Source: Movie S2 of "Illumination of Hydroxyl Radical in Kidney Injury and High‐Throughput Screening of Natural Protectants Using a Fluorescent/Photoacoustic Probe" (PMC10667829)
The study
The authors make a probe, CDIA, designed to become near-infrared fluorescent after reacting with hydroxyl radical. They pack it into low molecular weight chitosan nanoparticles intended to target kidney tubule cells, and test it in cultured cells and in mice with drug-induced kidney injury.

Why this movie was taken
It follows the loaded nanoprobe live in HK-2 cells (immortalised human kidney proximal tubule cells) given the nephrotoxic drug cisplatin for 24 h and then the nanoprobe (CDIA@FITC-LMWC NP) for 2 h. Four panels show the same field by confocal microscopy: top left, CDIA (red; excited at 640 nm); top right, FITC attached to the chitosan carrier (green; excited at 488 nm); bottom left, bright field; bottom right, merge. The printed clock runs from 0 to 19:51.261, read as minutes and seconds. The paper gives 40 s per frame for the related figure; whether this applies to every movie frame is unsure. Scale bar 20 µm.

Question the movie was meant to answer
How do the carrier signal and the CDIA signal behave over time in cisplatin-treated cells, and where in the cells is each found?

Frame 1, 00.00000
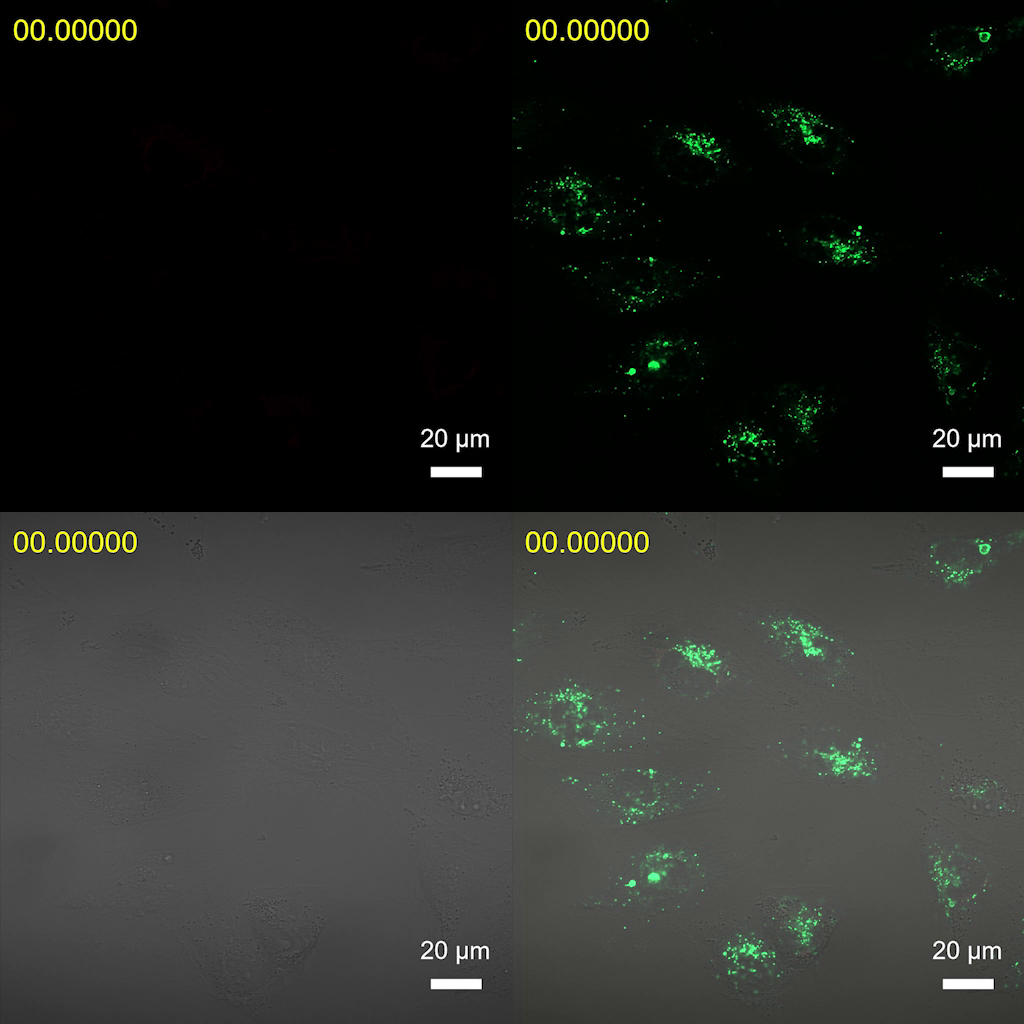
These HK-2 cells derive from the kidney proximal tubule, whose epithelium normally retrieves filtered proteins by endocytosis. In the kidney, the receptor megalin is thought to capture chitosan carriers like this one, but HK-2 cells make little megalin (PMC13581086), so other endocytic routes probably contribute here. Endosomes usually travel along microtubules toward lysosomes near the nucleus. Cisplatin enters tubule cells and damages nuclear and mitochondrial DNA (PMC8469643); hydrogen peroxide leaving mitochondria can react with ferrous iron to form hydroxyl radical. That radical travels only about 6 nm (PMC11762621), so CDIA must lie beside its source to be oxidised. The experiment therefore asks whether, when and where delivered cargo becomes oxidised.

After 24 h of cisplatin and 2 h of nanoprobe, the cells have already internalised the carrier. FITC sits in discrete puncta, clustered beside dark, oval nuclei in several cells and scattered in others, as expected for endosomes and probably lysosomes, though no organelle marker confirms this. One cell holds two larger bright bodies, about 3 and 4 µm across, and another a ring-like one, perhaps swollen vesicles. FITC dims in acid, so acidic compartments may be under-reported.

CDIA is extremely faint but already organised: in the upper cell and the right-of-centre cell it traces threads around the nucleus, and weak signal lies beside the nucleus in the right-hand lower cell and the cell near the right edge. Some dye has therefore probably reached that network, and perhaps been oxidised, before imaging began; autofluorescence or unreacted dye could add to it.

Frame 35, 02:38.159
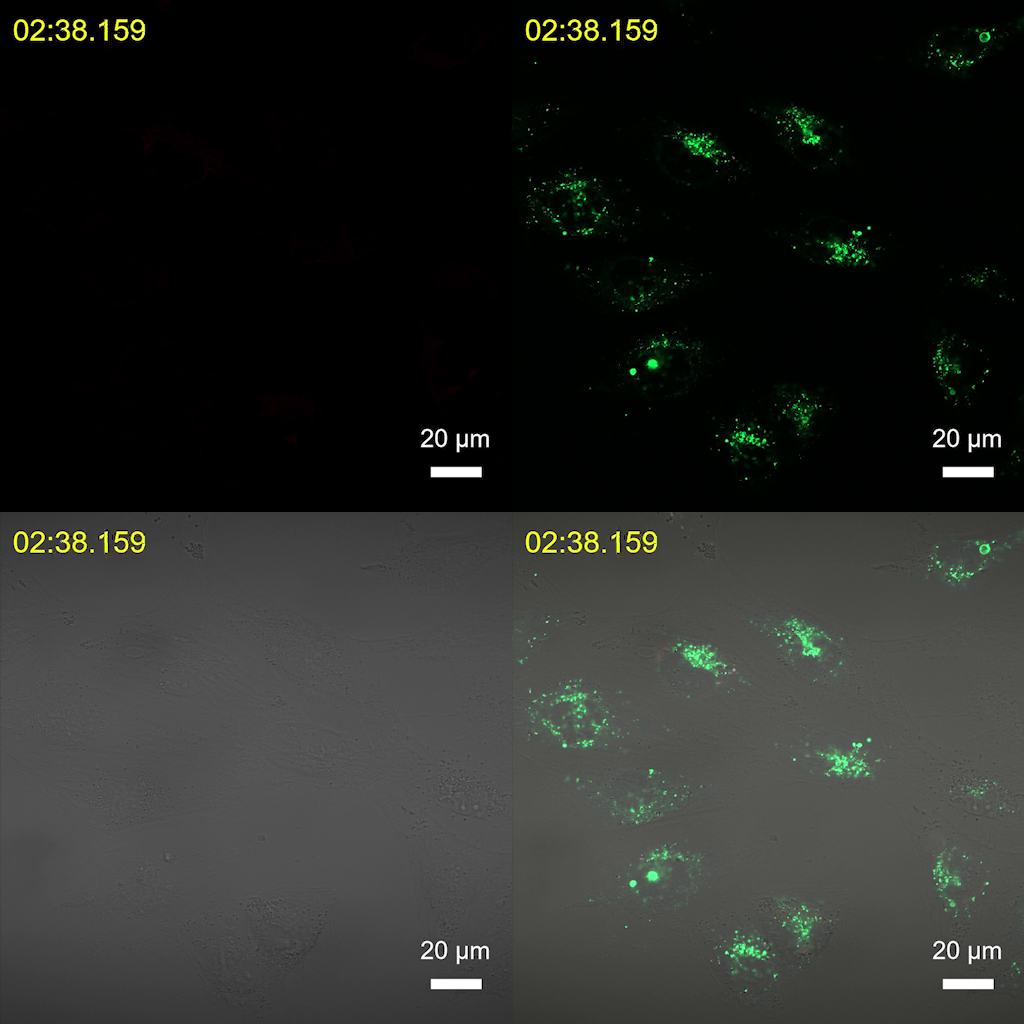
The HK-2 cells are still moving the carrier they have already internalised, without changing where most of it is held. Over two and a half minutes almost none of the original pattern of small FITC puncta survives, yet the clusters beside the nuclei persist. In the left-hand of the two neighbouring lower cells, puncta around the nucleus become somewhat sparser while the juxtanuclear cluster stays; the carrier's overall spread does not clearly shrink, so this is not a collapse into the cluster. This fits endosomes shuttling along microtubules around a perinuclear pool, though single vesicles cannot be followed reliably at this spacing and some may simply leave focus.

The two large bright bodies stay separate and nearly fixed, and the ring-like one persists, so these look like stable storage compartments rather than brief fusion events.

CDIA remains very dim but shows a definite structure. In the upper cell fine threads arch over the nucleus and run out along the cytoplasm, and similar threads cross the right-of-centre cell; much fainter outlines surround the nuclei of the left-hand cells. The signal is only slightly stronger than at the start. Thin, branching threads argue against dye still inside round carrier vesicles and suggest mitochondria or endoplasmic reticulum, but at this level autofluorescence could still contribute.

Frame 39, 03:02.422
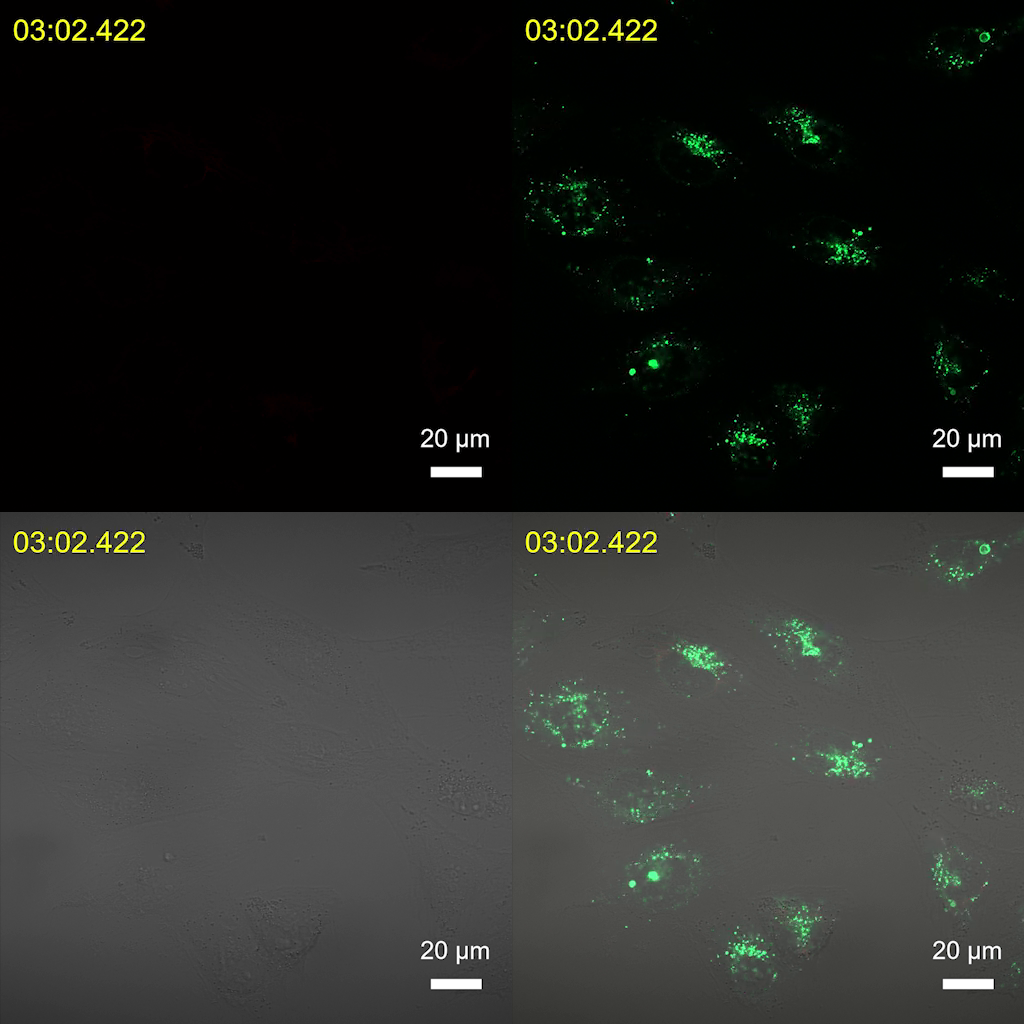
The cells keep their vesicle traffic running, but 24 seconds brings no net redistribution of the carrier. Small FITC puncta at the cell margins and around the nuclei change their pattern within 12-second steps, while the dense juxtanuclear clusters hold their place. That looks like local, back-and-forth movement, as expected when opposing motors pull on endosomes, although diffusion and drift through the focal plane could contribute.

The two large bodies and the ring-like one barely shift. Their size probably matters: in other cells, large vesicles are hindered by crowded cytoplasm and cytoskeleton. If motors drive the small vesicles, these injured cells still have ATP and usable microtubules.

CDIA has not measurably increased in this short interval. It keeps the same thread-like layout around the nuclei of the upper and right-of-centre cells and the same weak patches in the right-hand lower cell and the cell near the right edge. While carrier vesicles rearrange, the CDIA-bearing structure stays put, so the two signals report different compartments. Whether this faint signal is oxidised dye or background is not settled; only a sustained rise on the same structure would tell.

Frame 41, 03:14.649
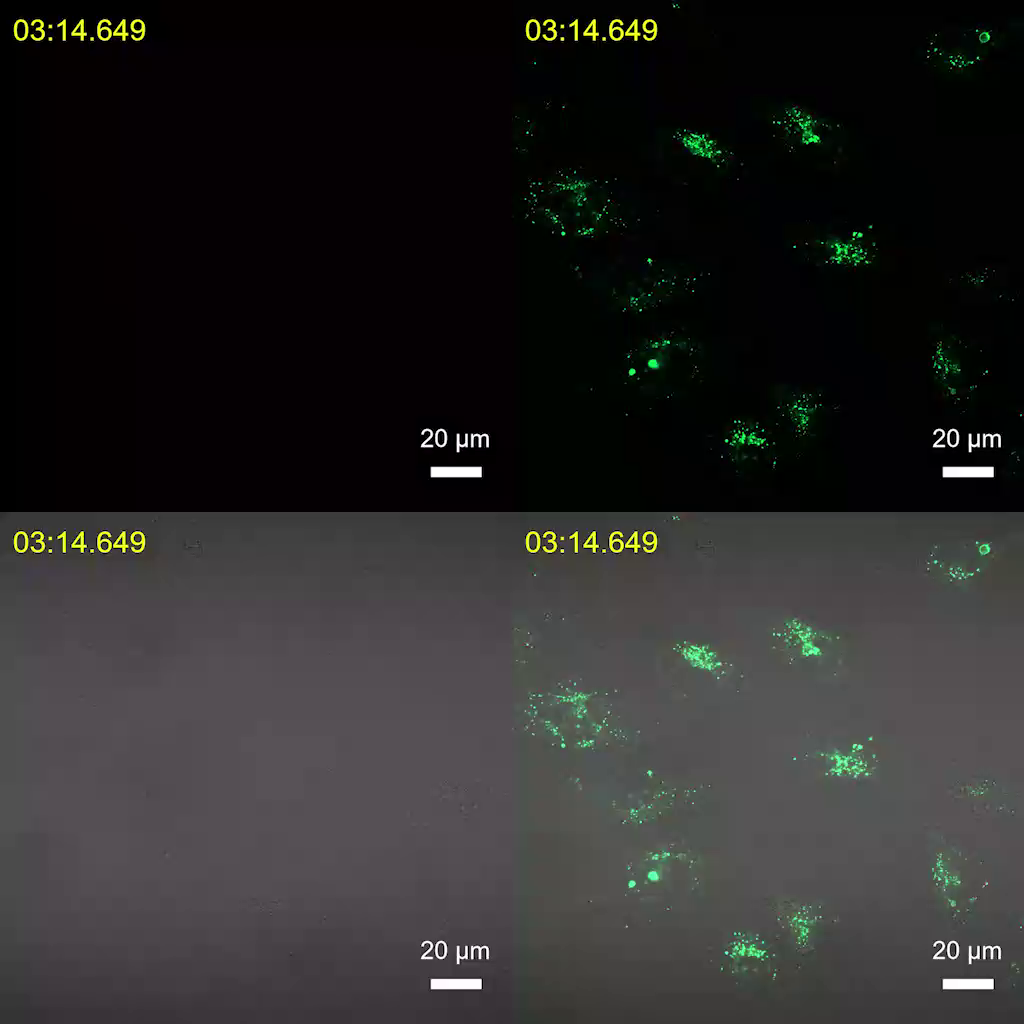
The HK-2 cells hold their carrier in the same compartments over these 12 seconds. The dense FITC clusters beside the nuclei, the two large bodies and the ring-like one all stay in place, and the small puncta show no net inward or outward movement. This is too short an interval for a perinuclear pool to be rebuilt, and it fits cargo already lodged in late endosomes or lysosomes, with only local jostling.

The very faint CDIA signal drops out in every cell at once, but dim FITC haze and bright-field cell texture are lost in the same frame, so compression explains this better than probe loss or a fall in hydroxyl radical.

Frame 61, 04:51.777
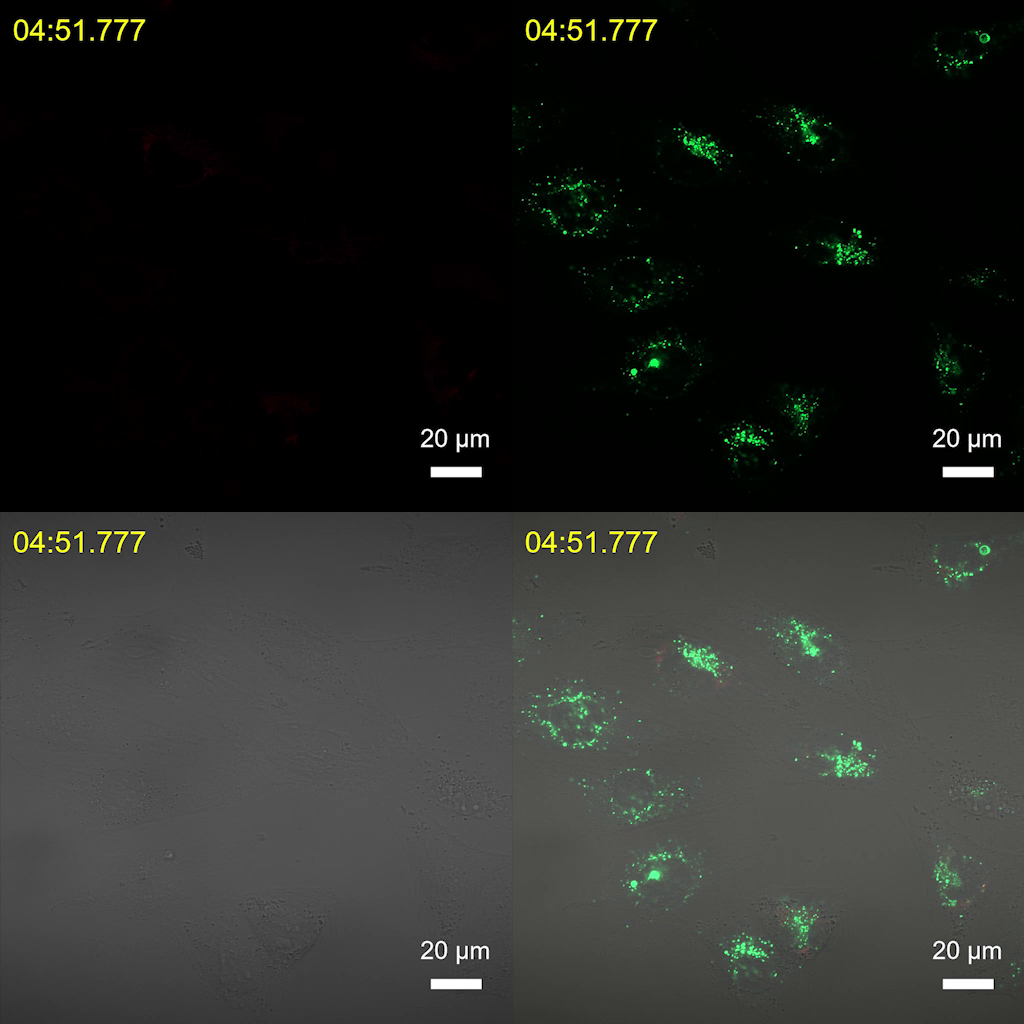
The cells are accumulating more active CDIA. After the compression dropout its signal returns stronger than before: by 04:51 it is about 1.5 times its 02:38 level in the upper cell, the right-hand lower cell, the right-of-centre cell, the cell near the right edge and the cell with the ring-like body, while empty background stays flat. A rise shared by cells but not by cell-free areas supports real activation or delivery of dye, although the signal is still only just above the display floor.

The location is more informative than the brightness. CDIA brightens on the perinuclear threads and patches that were already there, while the two large, brightest carrier bodies show no matching CDIA. That also argues against FITC light leaking into the CDIA channel. If this is oxidised dye, some has probably left its carrier and met hydroxyl radical, or been oxidised and then released; no transfer from a carrier vesicle to a thread is seen. Mitochondria are a possible site.

The carrier vesicles keep moving. In the cell above the one with the two large bodies, puncta shift from an oblique band toward a looser ring around the nucleus, so traffic is not solely toward one tight cluster. The other juxtanuclear clusters and the large bodies largely hold their positions.

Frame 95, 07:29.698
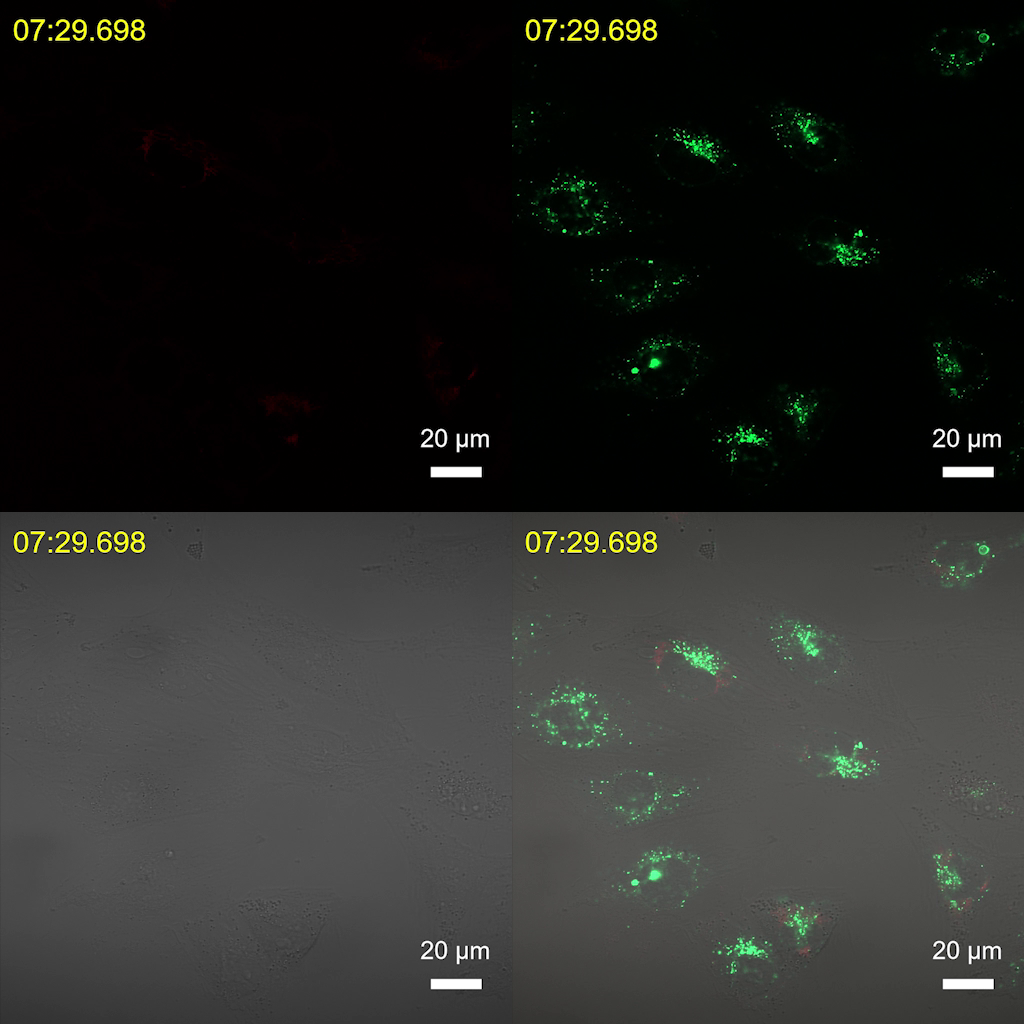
The cells keep activating CDIA, and the rise is now clear: in the brighter cells the signal is two and a half to three times its 02:38 level and still climbing steadily, without a sudden onset. The upper cell, the right-hand cell of the lower pair and the cell near the right edge lead in brightness. The cell with the two large FITC bodies, the left-hand cell and the one below it are much dimmer, but each shows a faint CDIA outline around its nucleus that is growing too, so they are weak responders rather than dark ones.

Carrier load does not predict activation: the left-hand cell is heavily loaded yet dim. In the upper cell, CDIA follows threads through the perinuclear cytoplasm around and beside the dense FITC cluster, sparing the nucleus. Local oxidant supply, escape of dye from vesicles, or the amount of membrane that binds it may therefore be limiting. Mitochondria or ER could hold the dye, but neither is marked, and repeated laser exposure could also generate oxidants.

FITC puncta keep rearranging around the nuclei without emptying the main clusters, and total FITC has hardly changed. The carrier pool thus stays largely vesicular while CDIA rises elsewhere, consistent with cargo separating from carrier.

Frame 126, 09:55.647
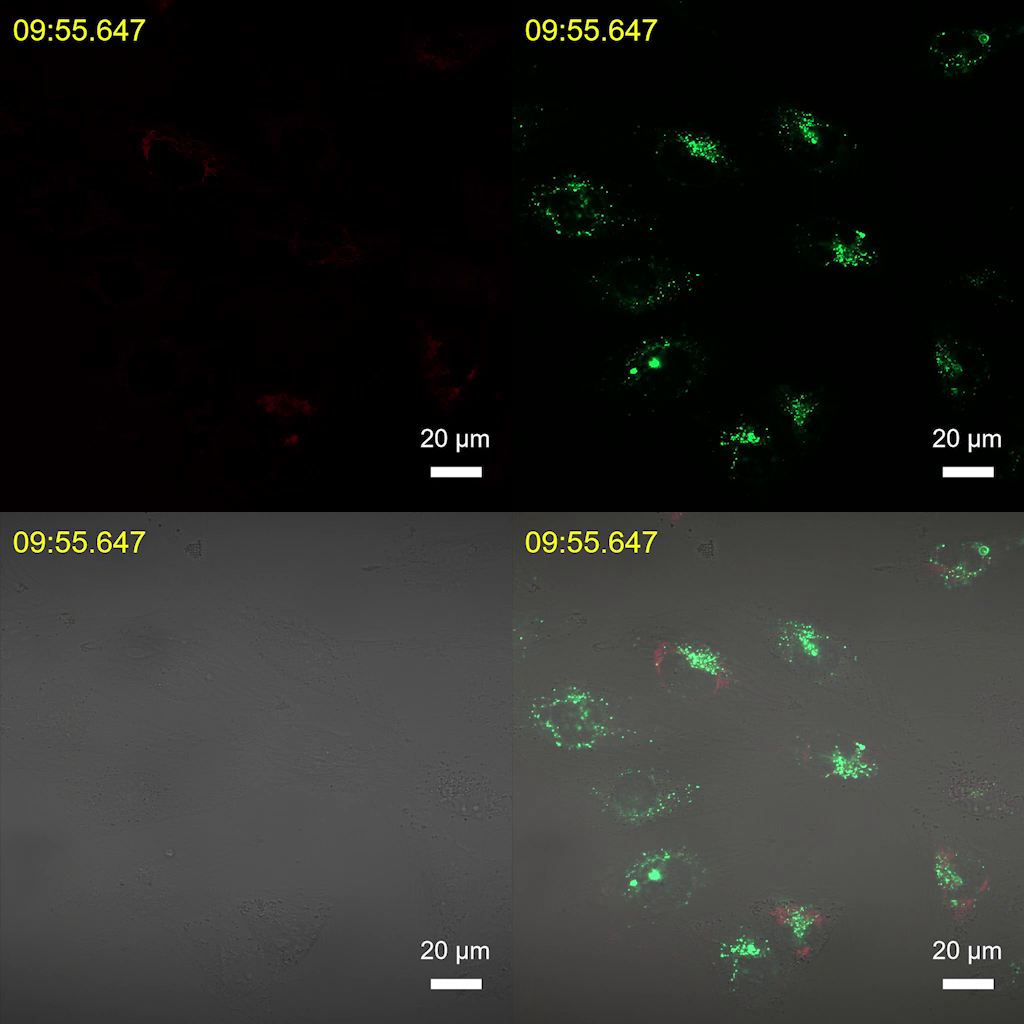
The HK-2 cells keep activating CDIA: the signal climbs by roughly another half since 07:29 and keeps the same layout. Bright and weak cells rise by similar factors, so cells differ mainly in how much CDIA they show, not in when it rises. Such shared timing points to something common to the field, such as dye supply or repeated illumination, as readily as to each cell's own oxidant production.

In the upper cell, CDIA continues to brighten on the fine threads curving around the dark nucleus, a pattern that has been there since the start. That texture suggests mitochondria or ER. Lipophilic cations are drawn into mitochondria by their membrane potential (PMC11762621); if CDIA's product is such a cation, the pattern may mark where the dye settles rather than where hydroxyl radical formed.

The carrier signal, stable until about 08:18, has begun to slip by around a tenth in most cells, too little yet to say why.

Carrier traffic continues: in the left cell of the lower pair, a short file of puncta runs from the cluster along the edge of the nucleus, first visible at about 07:30 to 08:18 and still present, probably vesicles on a microtubule track.

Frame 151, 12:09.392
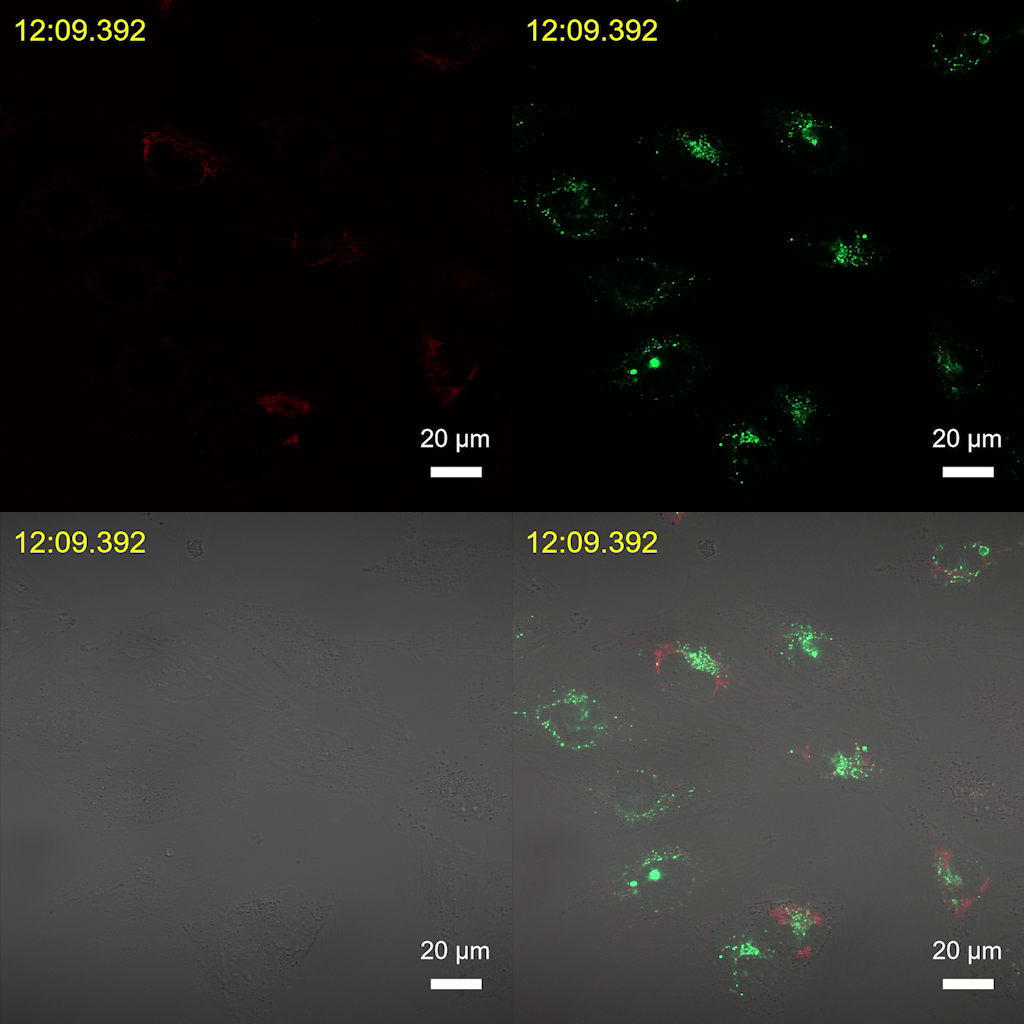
The HK-2 cells continue to build up CDIA signal while their vesicular FITC signal now falls quickly. CDIA gains about another third to a half in most bright cells since 09:55, keeping its threads in the upper cell and its patches flanking the carrier in the right-hand lower cell, and becoming clearer on both sides of the right-of-centre cell's FITC cluster. Continued oxidation, or oxidised dye accumulating on the same membranes, would explain growth without relocation.

FITC is down to about two thirds of its starting level, in cells with very different carrier loads, while the two large bodies still look bright only because they are saturated. Opposite trends in the two signals argue against simple focus loss. Photobleaching by repeated scanning is likely to contribute, but bleaching alone under steady illumination should be fastest at the start, and FITC held almost steady for eight minutes. Early relief of self-quenching in densely packed dye could have masked bleaching; vesicle acidification, carrier breakdown or a change in scanning are alternatives. None shows carrier leaving the cells.

Traffic persists: in the left lower cell the file of puncta thins but still runs along the nuclear edge.

